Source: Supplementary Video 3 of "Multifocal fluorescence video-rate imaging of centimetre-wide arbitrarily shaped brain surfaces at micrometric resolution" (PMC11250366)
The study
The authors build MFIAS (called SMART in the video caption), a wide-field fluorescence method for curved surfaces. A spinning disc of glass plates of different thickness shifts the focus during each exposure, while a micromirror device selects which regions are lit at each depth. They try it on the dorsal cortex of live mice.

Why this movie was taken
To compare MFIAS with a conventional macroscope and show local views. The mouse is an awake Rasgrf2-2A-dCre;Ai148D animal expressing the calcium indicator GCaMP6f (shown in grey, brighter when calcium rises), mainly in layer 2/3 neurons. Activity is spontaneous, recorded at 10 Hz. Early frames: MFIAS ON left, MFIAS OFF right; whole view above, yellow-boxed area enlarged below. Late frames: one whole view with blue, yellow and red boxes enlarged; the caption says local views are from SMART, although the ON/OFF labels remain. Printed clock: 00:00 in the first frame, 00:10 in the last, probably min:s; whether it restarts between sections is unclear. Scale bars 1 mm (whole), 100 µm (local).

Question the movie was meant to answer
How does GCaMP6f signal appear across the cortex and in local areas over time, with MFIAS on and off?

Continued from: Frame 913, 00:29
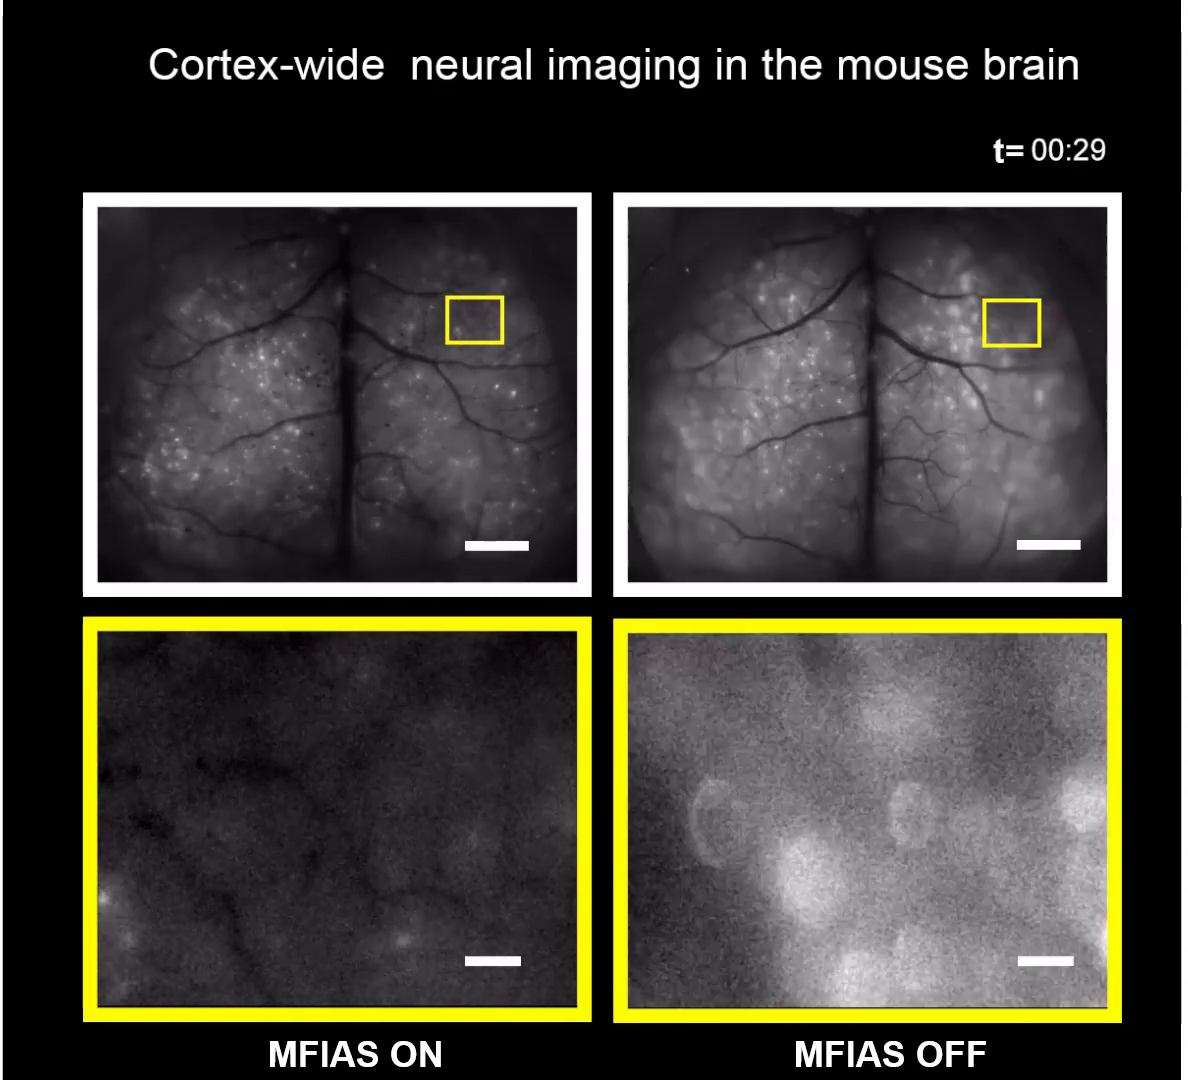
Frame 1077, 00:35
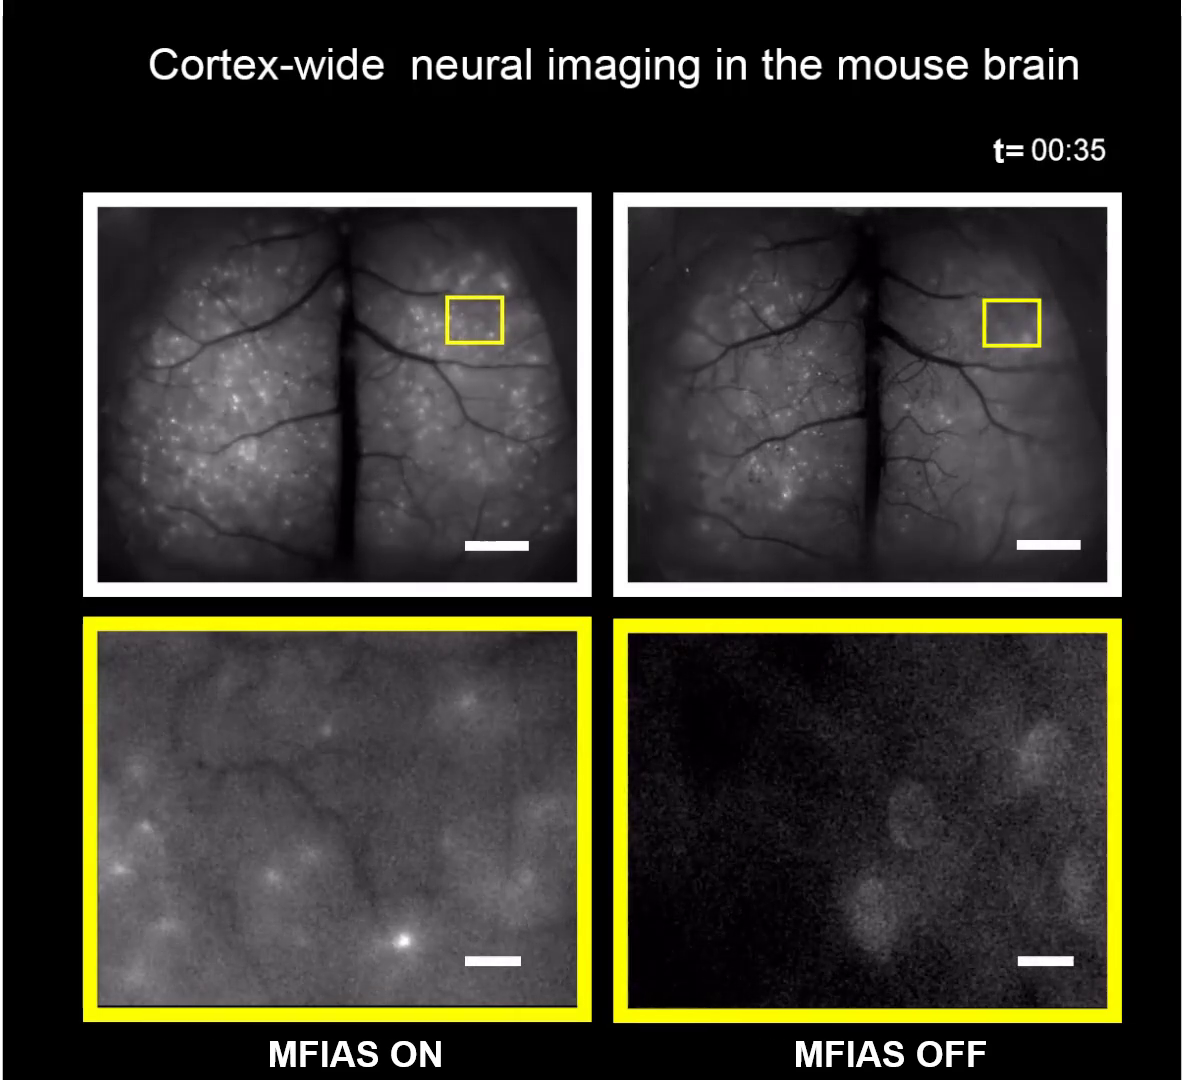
Layer 2/3 keeps pairing brief broad surges with private firing by single cells. With MFIAS OFF, the 00:29 surge has subsided by late 00:30; both hemispheres brighten again at 00:33, strongest in medial cortex, and the local glow has mostly gone by 00:34, so shared drive probably comes in pulses of about a second. Between pulses, a new defocused neuron lights at 00:32. The central disc outlasts the 00:29 surge through 00:31, longer than one GCaMP6f transient usually lasts. My reading of rings as decaying calcium was therefore too simple: some may be baseline fluorescence or weak continued firing.

Under MFIAS ON, the sinus widens from about 250 to 480 µm in roughly half a second at 00:30, as the previously dark box and the rest of the cortex brighten, so brain movement or pressure probably changed. In the box, one neuron peaks at 00:31, dims through 00:32 and peaks again at 00:35, probably two separate bursts; another peaks at 00:33, and a medial group at 00:34. By 00:35 diffuse glow and active cells increase, especially in the opposite hemisphere.

The OFF sinus also broadens, between 00:34 and 00:35, and fine surface vessels sharpen, so brain movement or more blood may add to the dimming.

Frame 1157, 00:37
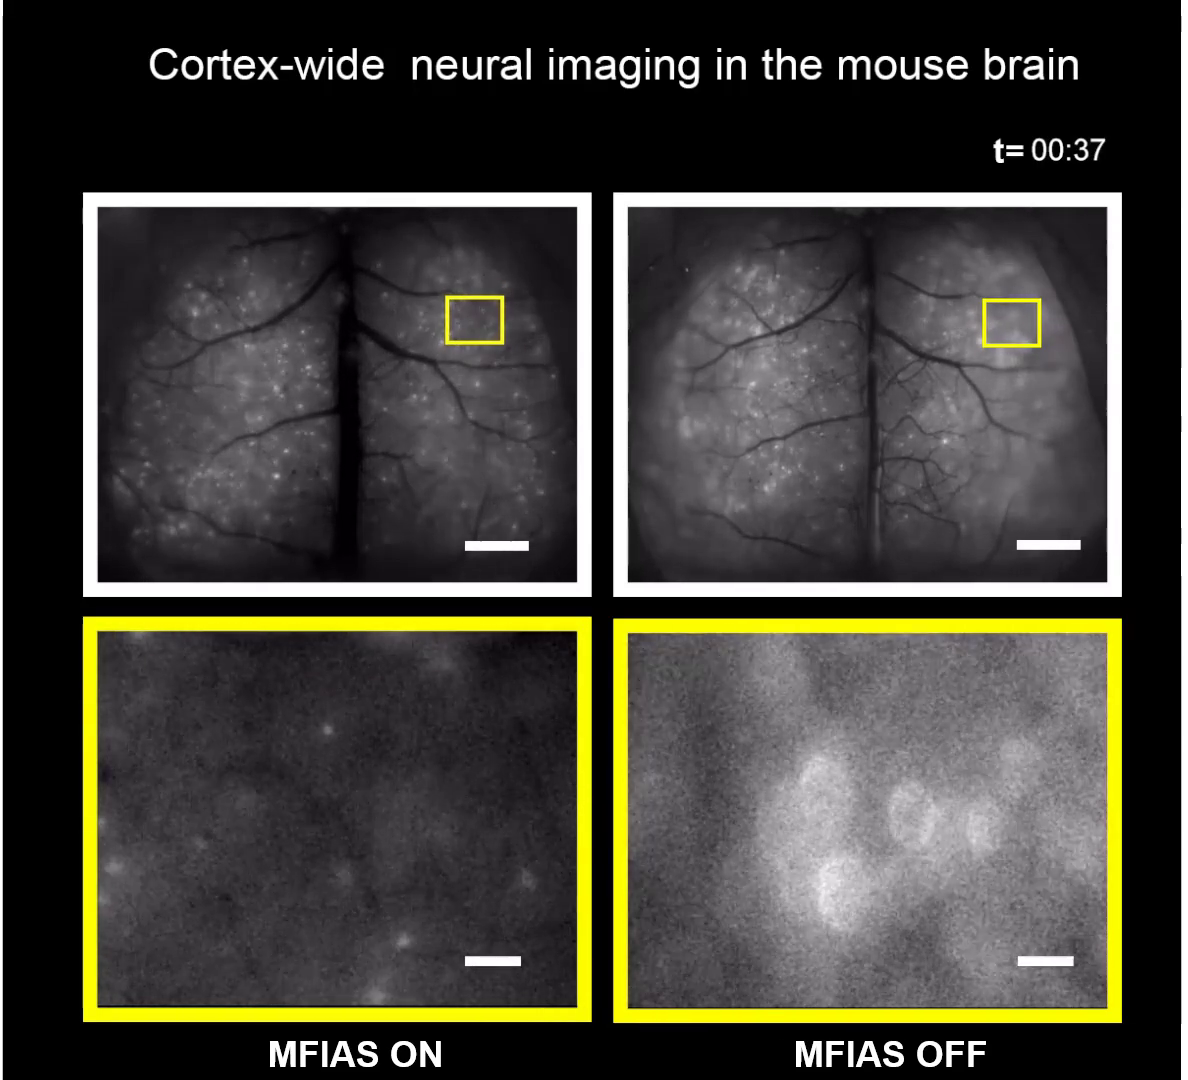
Layer 2/3 under MFIAS OFF shifts from isolated firing into a long surge. At 00:36 one neuron toward the medial side of the enlarged area flashes while the cortex is still dim. Both hemispheres then brighten and stay raised through 00:37, probably from sustained arousal- or movement-related drive. Within that surge, cells peak in sequence: the medial neuron fades, the central one brightens and then falls back to a ring, and by late 00:37 a more lateral group glows over a broad patch, perhaps blurred neuropil or deeper cells. The central ring nearly vanished at 00:36 before this, so it is not simply fixed baseline fluorescence.

The brightening comes first; the midline sinus then narrows through 00:37, from about 330 to 110 µm, and a bright posterior strip appears, as it did under MFIAS ON at 00:23 to 00:25. A movement or vascular change therefore accompanies this surge but did not start it.

Under MFIAS ON, the surge peaks in the middle of 00:35 and subsides as 00:36 begins. A tight medial group in the box then flares for about half a second during 00:36, with a smaller rise over both hemispheres. One small neuron lights late in 00:35, fades, then brightens again at 00:37 in quieter tissue, probably a second, private burst.

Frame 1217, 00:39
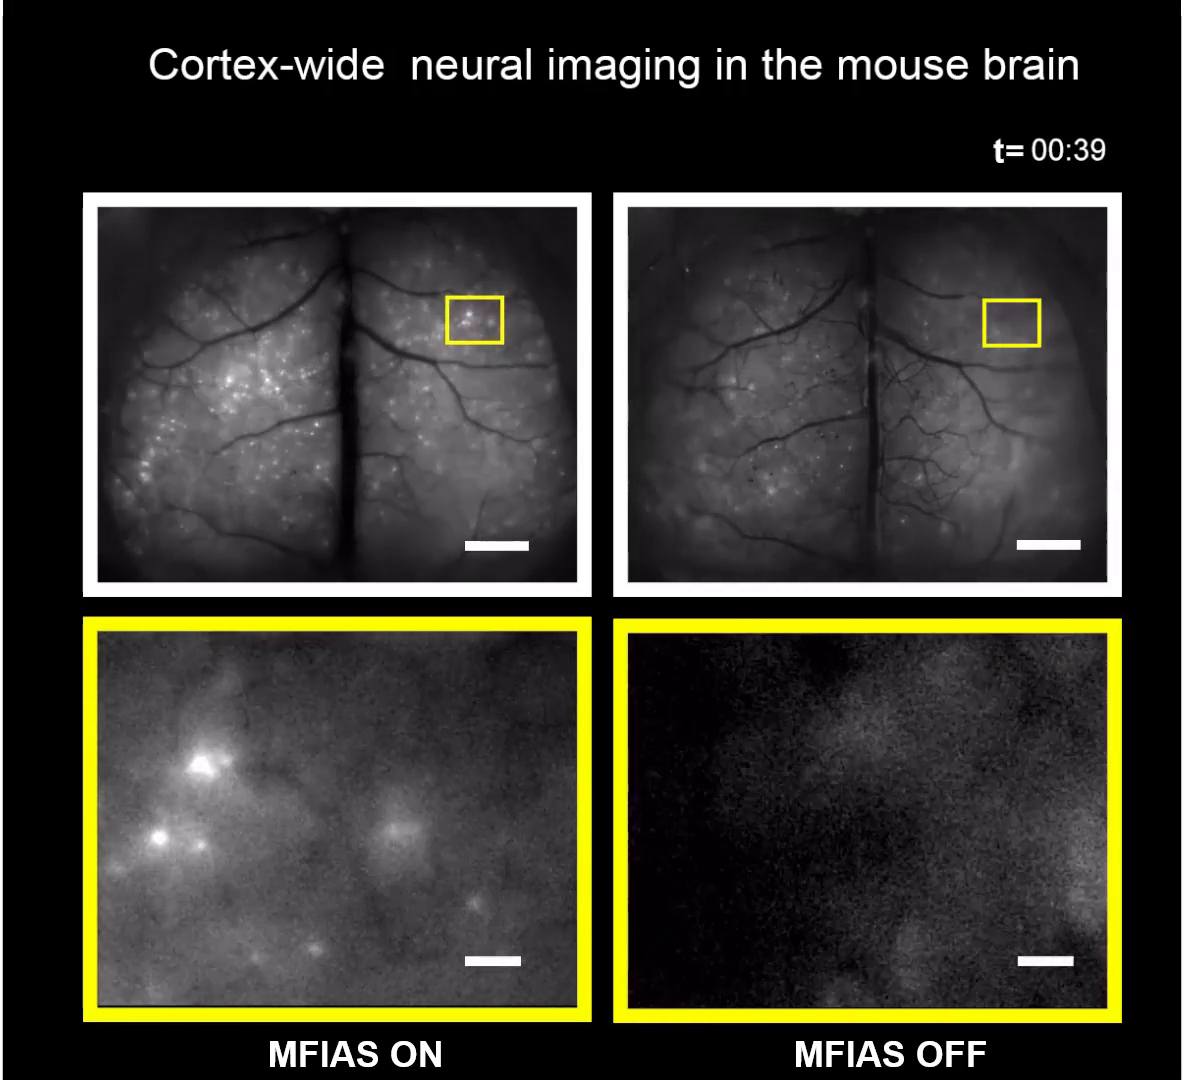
Layer 2/3 ends its long surge under MFIAS OFF in stages, while under MFIAS ON a regional group is recruited. With MFIAS OFF, GCaMP6f stays high across both hemispheres into 00:38, then falls over about a second as shared drive probably wanes and calcium is cleared. Cells still peak in turn: one source near the centre of the enlarged area flares early in 00:38, another brightens at its medial margin as the first fades, and a third, also medial, outlasts the surge into 00:39. The rings vanish with the glow, again arguing against purely fixed baseline fluorescence. The posterior sinus strip also dims, so blood or movement may contribute.

Under MFIAS ON, a cluster in the opposite hemisphere lights at 00:39 and persists, with shifting members. In the box, a single neuron peaks and fades, then a medial group fires strongly; its halo is probably scattered light plus active neuropil. The sinus stays broad and dark, so this local recruitment is more convincingly neural than the broad surges.

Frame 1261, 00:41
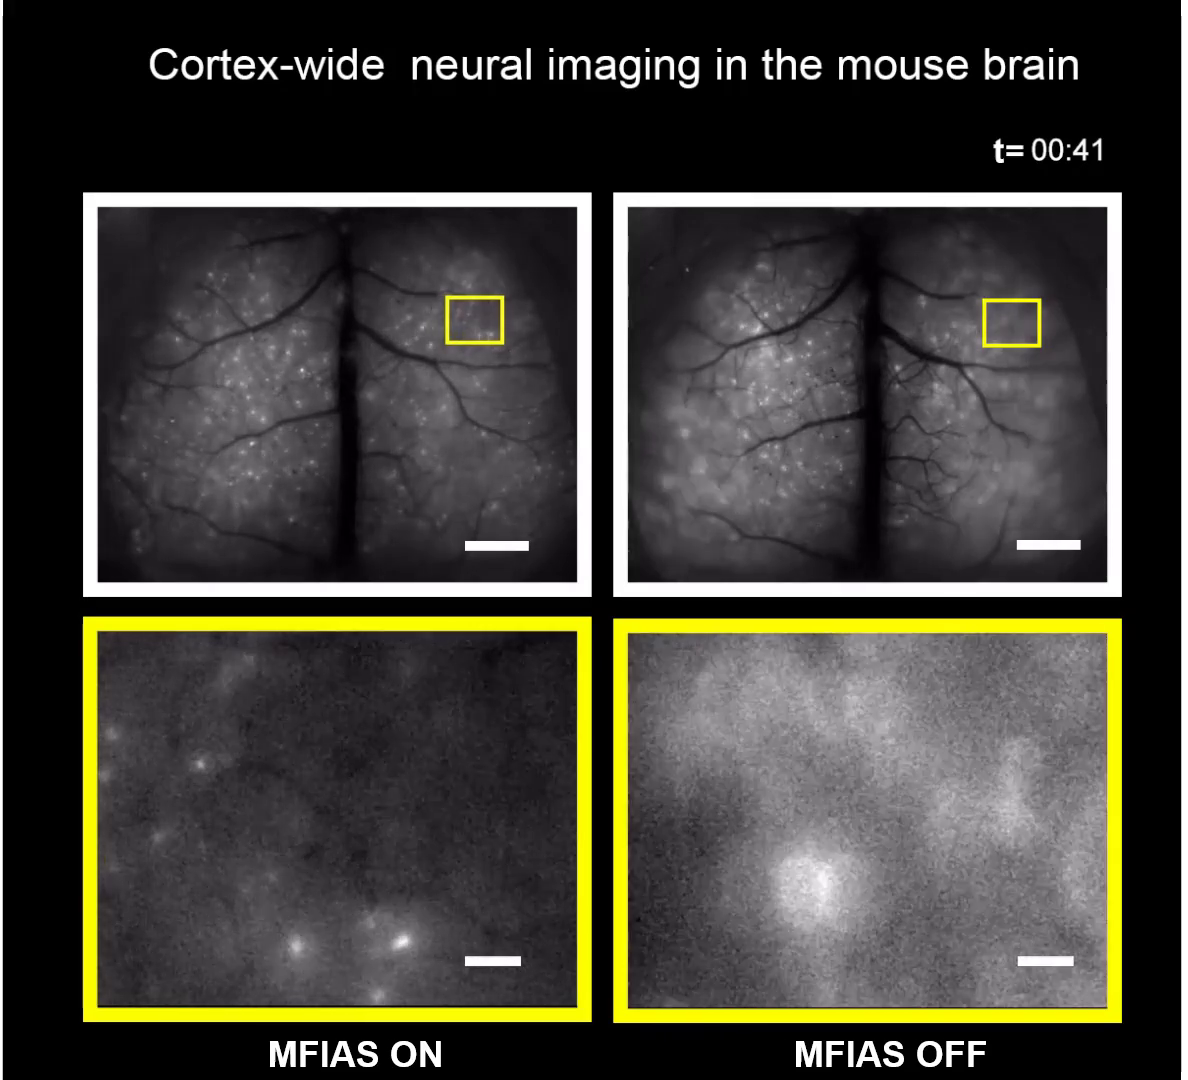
Layer 2/3 under MFIAS OFF recruits cells one after another, then joins another broad surge, while regional activity under MFIAS ON winds down. With MFIAS OFF, one anterior neuron in the enlarged area lights at 00:40 and fades, then neurons on its medial side fire in turn. By 00:41 a source nearer the centre appears as two overlapping discs with a brighter seam, probably two neighbouring neurons active together, and then merges into one patch as GCaMP6f rises across both hemispheres.

The midline sinus widens from about 170 to 480 µm and darkens during this rise, the opposite of 00:36 to 00:37, and fine vessels sharpen. Sinus narrowing is therefore not a fixed companion of OFF surges. Lower blood absorption becomes an unlikely cause here, but most of the widening takes less than half a second, so brain movement accompanies the neural drive and may alter focus as well.

Under MFIAS ON, the medial group fades unevenly, with one neuron lingering weakly, as a different group fires along the box's posterior edge. The halo and the opposite hemisphere's lateral cluster subside, probably as local drive ends and calcium is cleared.

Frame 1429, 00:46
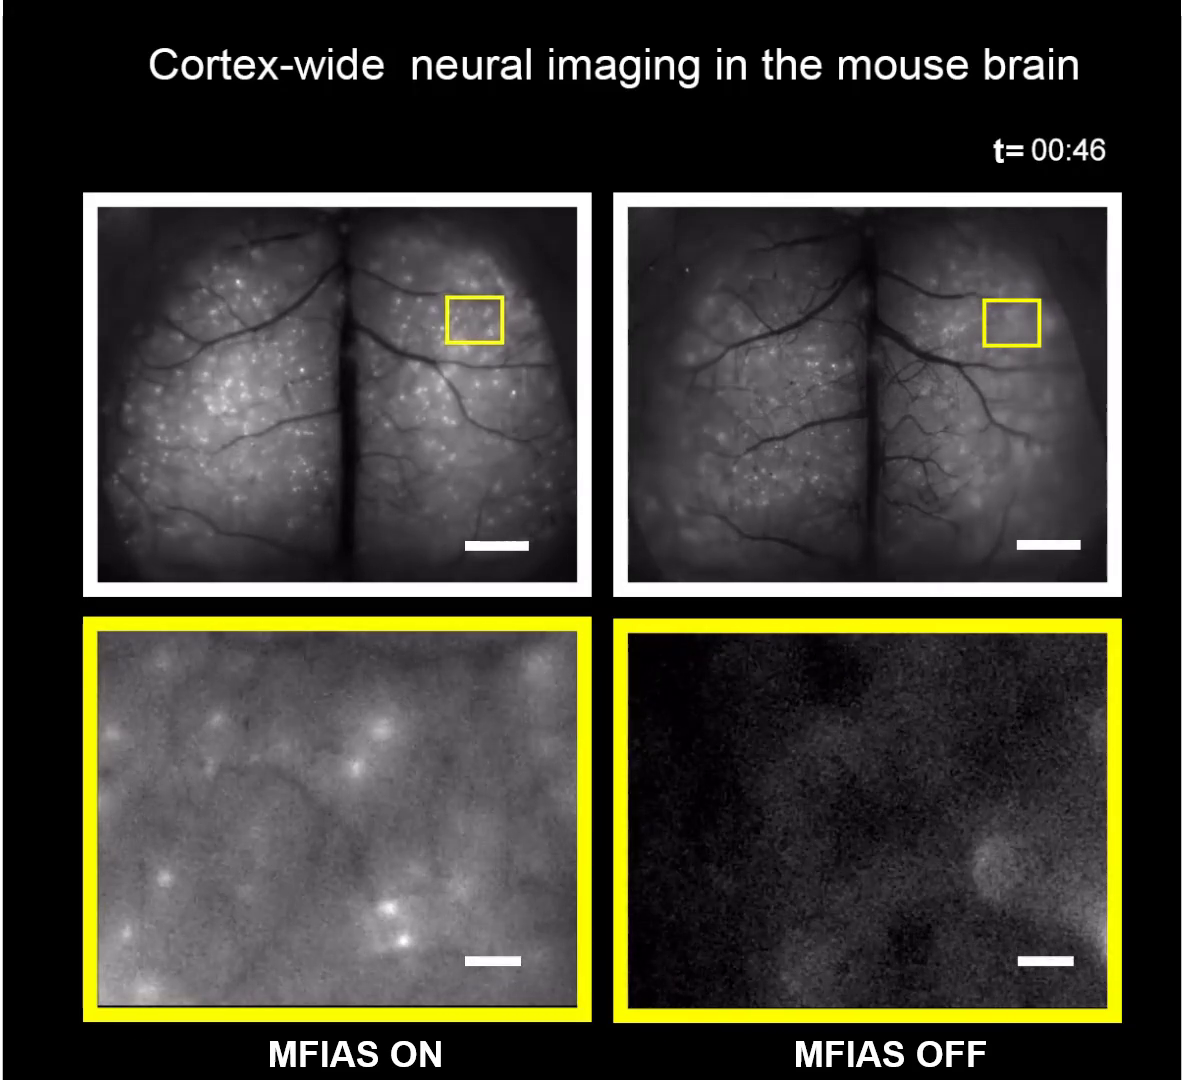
Layer 2/3 under MFIAS OFF passes through two surges with different reach. The first continues in the enlarged area into 00:42 and is gone by 00:43; the whole cortex darkens abruptly as 00:42 begins, when the sinus is at its widest, about 530 µm, so brain movement or blood probably adds to the fall. In the quiet that follows, one neuron on the lateral side of the enlarged area fires at 00:44, then falls to a ring by 00:45. During 00:44 the medial cortex of that same hemisphere brightens strongly, while the enlarged lateral area stays dim. Lateral cortex of both hemispheres and the enlarged area rise only late in 00:45, nearly a second later, and are fading in 00:46. This medial-then-lateral order suggests sequential regional recruitment, perhaps through corticocortical or thalamic input. Neurons at the medial side that were bright at 00:42 may return during this rise.

The sinus is narrower in the dim late-00:46 cortex than in the bright 00:41 one, further weakening any simple link between its width and the surges.

Under MFIAS ON, box activity swells briefly at the turn of 00:44, again during 00:45, when one medial neuron is very strong, and then late in 00:46 together with both hemispheres. A posterior neuron lit at 00:41 probably fires again, now beside an active neighbour.

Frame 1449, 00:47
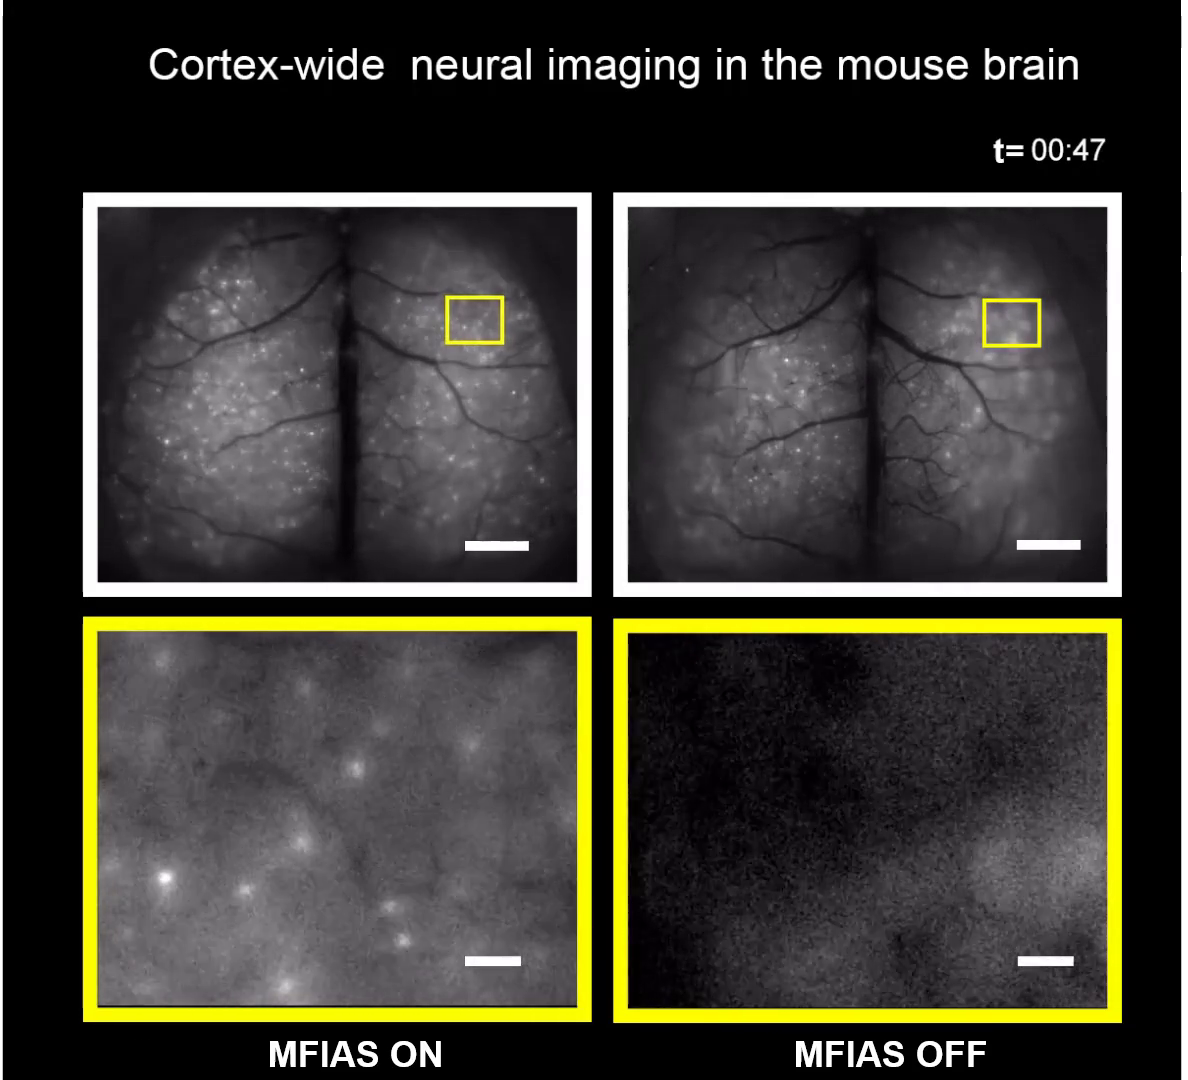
Layer 2/3 under MFIAS ON hands activity from one set of neurons to another as its surge wanes. In the box, the posterior pair and the more anterior cell of a central pair peak first, then dim within the second. The other central neuron stays lit, so these neighbours, bright together at 00:46, do not share one firing schedule. Meanwhile a medial neuron climbs to become the brightest in the box, and new cells light in the centre and along the posterior edge. Cells gaining calcium while the surrounding glow falls are probably firing on their own local input. A small curved vessel darkens as the glow drops, so extra blood absorption may contribute to that fall.

With MFIAS OFF, the cortex as a whole stays dim. In the enlarged area, the disc at the medial margin softens into a faint medial and posterior glow without distinct discs, probably neuropil and overlapping defocused cells. By the end, local groups near the midline and in the anterior cortex of the other hemisphere begin to brighten. The sinus hardly changes, which favours a neural origin for these small groups.

